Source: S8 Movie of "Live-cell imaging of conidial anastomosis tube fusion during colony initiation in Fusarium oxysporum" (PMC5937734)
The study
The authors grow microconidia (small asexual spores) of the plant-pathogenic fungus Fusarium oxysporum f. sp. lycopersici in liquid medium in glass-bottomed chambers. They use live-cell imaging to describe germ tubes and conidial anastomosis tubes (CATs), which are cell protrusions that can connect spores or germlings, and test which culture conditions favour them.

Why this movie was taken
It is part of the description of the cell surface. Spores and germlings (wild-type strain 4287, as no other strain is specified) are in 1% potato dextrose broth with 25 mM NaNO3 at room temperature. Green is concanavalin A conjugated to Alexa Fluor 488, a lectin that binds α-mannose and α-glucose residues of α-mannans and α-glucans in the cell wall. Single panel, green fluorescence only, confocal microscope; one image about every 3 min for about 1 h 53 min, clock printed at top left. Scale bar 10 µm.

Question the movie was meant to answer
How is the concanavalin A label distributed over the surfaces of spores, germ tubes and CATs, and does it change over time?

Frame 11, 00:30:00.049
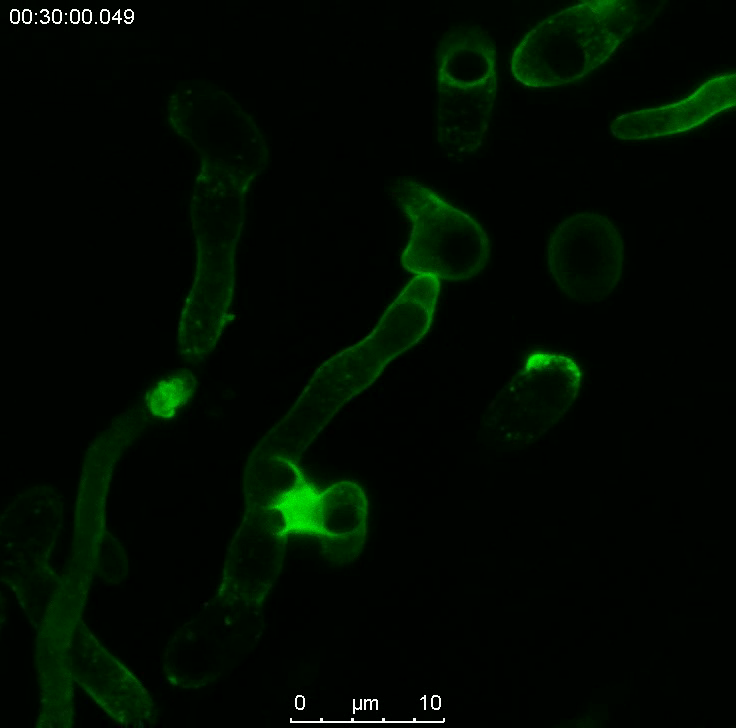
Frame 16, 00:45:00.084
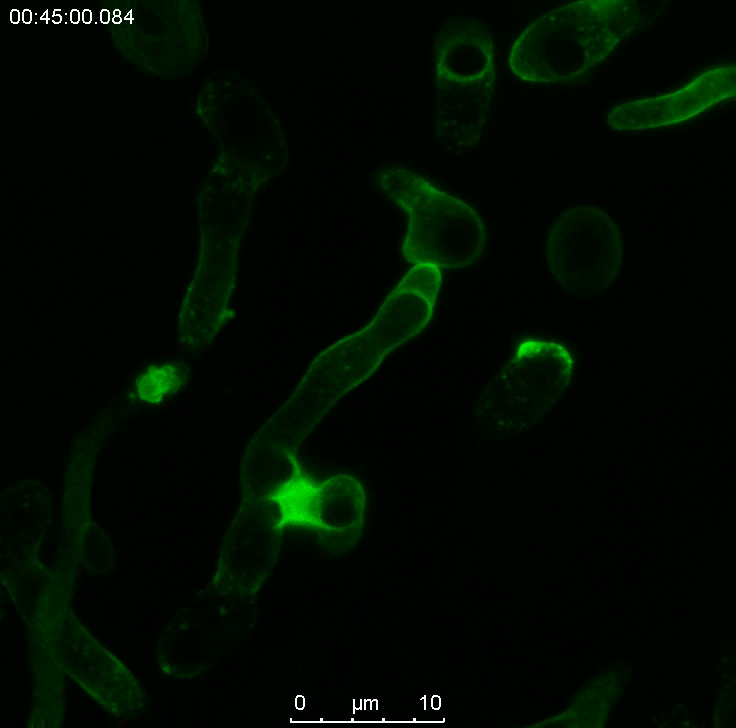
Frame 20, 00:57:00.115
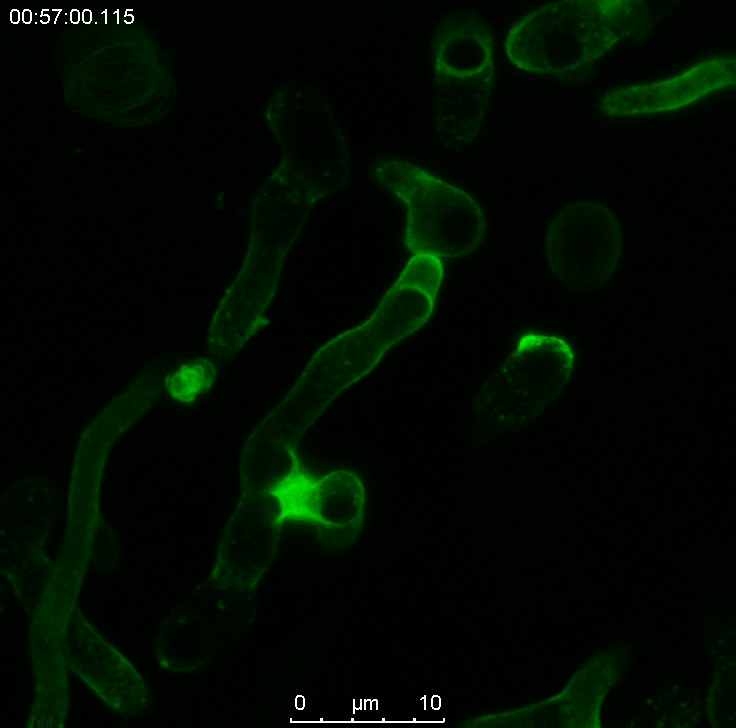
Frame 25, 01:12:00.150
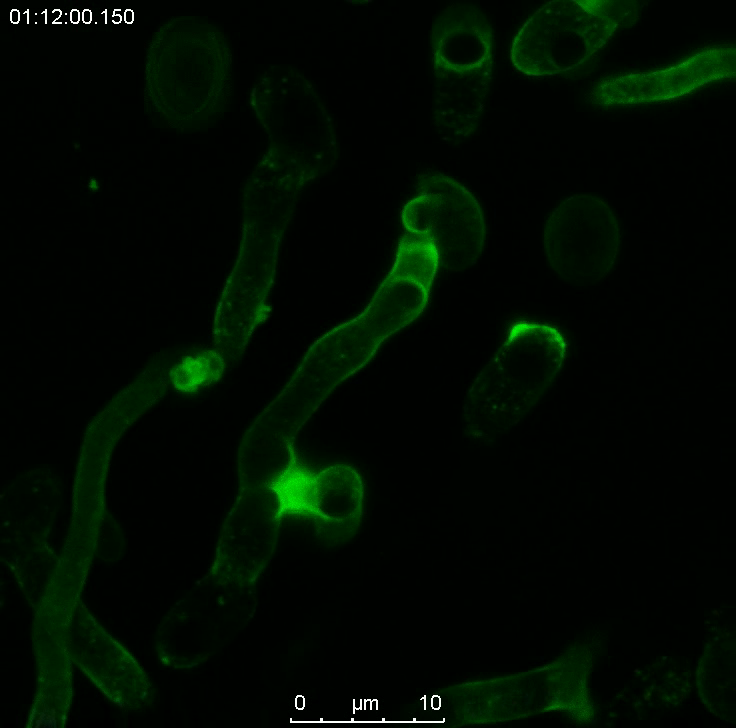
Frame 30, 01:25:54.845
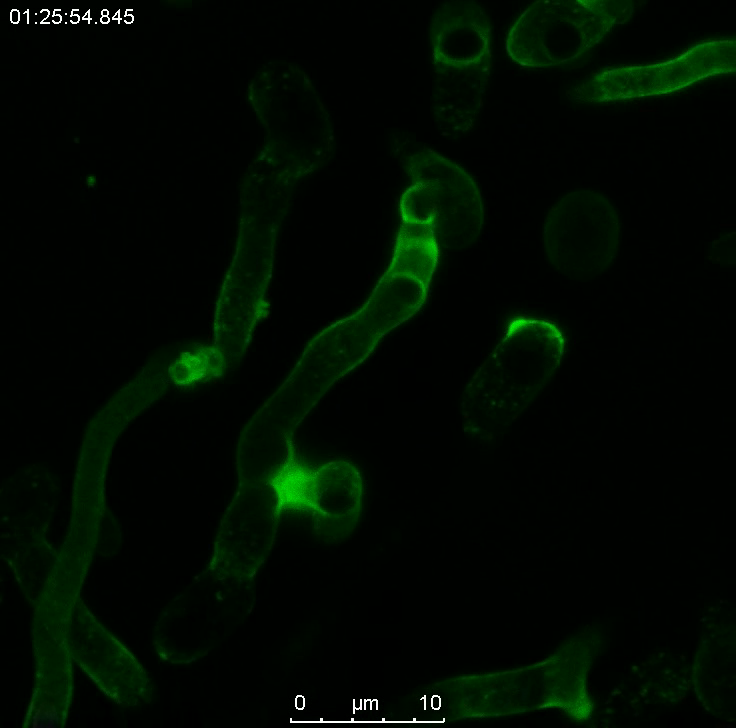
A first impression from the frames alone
A convex, labelled dome closes off the living part of the tube behind a lectin-filled end chamber. Frames: from about 21-24 min a curved labelled line appears behind the tube tip. It becomes a complete dome bulging toward the spore and persists to the end. The chamber beyond it holds diffuse label, while the tube behind stays dim. Established: the lectin should not readily enter intact cells, and a septum next to a compartment that has lost turgor bulges into it. Inference: the contacting tip may have died or leaked and been sealed off, or a new tip may be regrowing inside the old wall. A contact that ends in a sealed, emptied tip would be an outcome different from simple fusion. A focus shift onto an existing septum, or two overlapping surfaces, could explain the timing.

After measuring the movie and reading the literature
Domed boundary behind a bright fungal fusion tube
In the one fungal tube that shows it, a rounded boundary separates the dim tube from a brightly stained end piece touching a spore, but the two-zone pattern is already there in the first frame, so the movie does not show a dying tip being sealed off.

What cannot be decided comes first: this tube has no z-stack, septum stain, cytoplasmic marker or viability dye, so neither death of the tip nor open fusion is tested.

A germ tube of Fusarium oxysporum touches a spore, and its end is brightly labelled by concanavalin A. The first reader saw a domed line appear behind that end at 21-24 min and proposed a dead or leaking tip being walled off.

The dome is real in this one tube. In registered frames a thin labelled line, convex toward the spore, crosses the tube and lasts to the end, staying within a few pixels for 113 min. By eye, two other bright contact-like sites and a free tip in the field show no such chamber.

Its birth is not shown. The brightness step that the line marks exists in the first frame (1.65), rising to 2.0 by frame 14 and about 2.6 after frame 21. Between frames 1 and 14 the line's contrast rises from 1.14 to 2.05, while the tube's own side walls, which are not new, sharpen at all three sites measured. A slow focus change is the simplest cause. Three measurements resist it as the whole answer: the dome lags the nearest wall by about five frames, one wall site fades later while the dome does not, and the dome jumps at frames 20-21 with no wall change. Real gain of label on an existing boundary is possible.

The bright zone also lengthens, from 1.7 to 3.8 um between dome and far end, finishing in a cup against the spore. A growing fusion tube would do this; but the spore changes focus and orientation at frames 22-24, so stretching or a newly exposed surface may contribute. The dome never advances, so regrowth inside the old wall is not seen.

The source paper prints this event as Fig 11, calls it a fusing conidial anastomosis tube, and reports that such tubes stain strongly. The dome is visible there, and a like arrangement occurs at 1 of 3 arrowed sites in Fig 10A1, but no passage read mentions it. Brightfield in Fig 11C-D hints at a physical edge. None of the five other movies opened carries the lectin.

Commitment: an already present boundary between germ tube and strongly labelled CAT zone, sharpened mostly by focus (55%); a true domed wall in a label-rich sheath or matrix (28%); a sealed dead tip or regrowth (10%); overlap or a conidiogenous collar (7%). Rupture during fusion and plugging after injury are known in Neurospora. What remains is modest: bright lectin label alone does not prove open fusion at this site.

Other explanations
(1) A real transverse wall or rounded cell end inside a label-rich sheath or matrix, not linked to death: about 28%. For: wall-like line, brightfield edge, dome changes not matched by side walls, authors allow an extracellular matrix on CATs. Against: calcofluor septa in Fig 10B1 look straight; no septum stain at this site.
(2) Dead or leaked tip sealed off, or regrowth inside the old wall (first reader): about 10%. For: diffuse label in the zone, dome convex toward it, featureless brightfield beyond it, continued rise of label (step 1.65 to 2.6). Against: no sealing event, step at frame 1, dome does not advance, bright zone lengthens, no visible collapse. Viability untested.
(3) Overlapping separate cell or conidiogenous collar: about 7%. For: Fig 12 bright collars around a dark round spore resemble the late cup. Against: side walls run on from the tube; brightfield shows one tube meeting a spore.
(4) Compression or saturation: rejected for frames 9-39 (dome peaks 58-118); frames 1-7 are blocky, so absence of a thin line there is weak evidence either way.

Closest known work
Nearest: PMC5937734 (source; opened): the same event and bright zone, read as CAT-specific surface. Left as new: only the unmentioned domed boundary, in one tube plus one similar published image. PMC12561907 (opened, passages): Neurospora germlings may lyse during fusion; a chitin synthase regulator gathers at fusion sites, septa and plugs separating healthy from injured hypha; lysed pairs are described as vacuolated, and no lectin-filled end chamber appears in the passages read. PMC8780837 (opened, passages): F. oxysporum CAT formation and calcium; no match in the passages returned. PMC3271119 (not opened, search opening only): incompatibility and CAT fusion in Colletotrichum. Searches on regrowth in old hyphae and compartment death after fusion gave no direct match.

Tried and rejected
Drift as the cause (registered; dome stays put). Saturation (dome below 120). A compartment first formed at frames 7-9 (step already 1.65 in frame 1). Regrowing tip (dome does not advance). Static chamber (bright zone lengthens, with the caveat of the focus and spore change at frames 22-24). Focus as the whole explanation (three measurements do not fit). Other movies as controls (no lectin channel). Separating brightfield from green in Fig 11 numerically (figures not available to the sandbox; judged by eye).

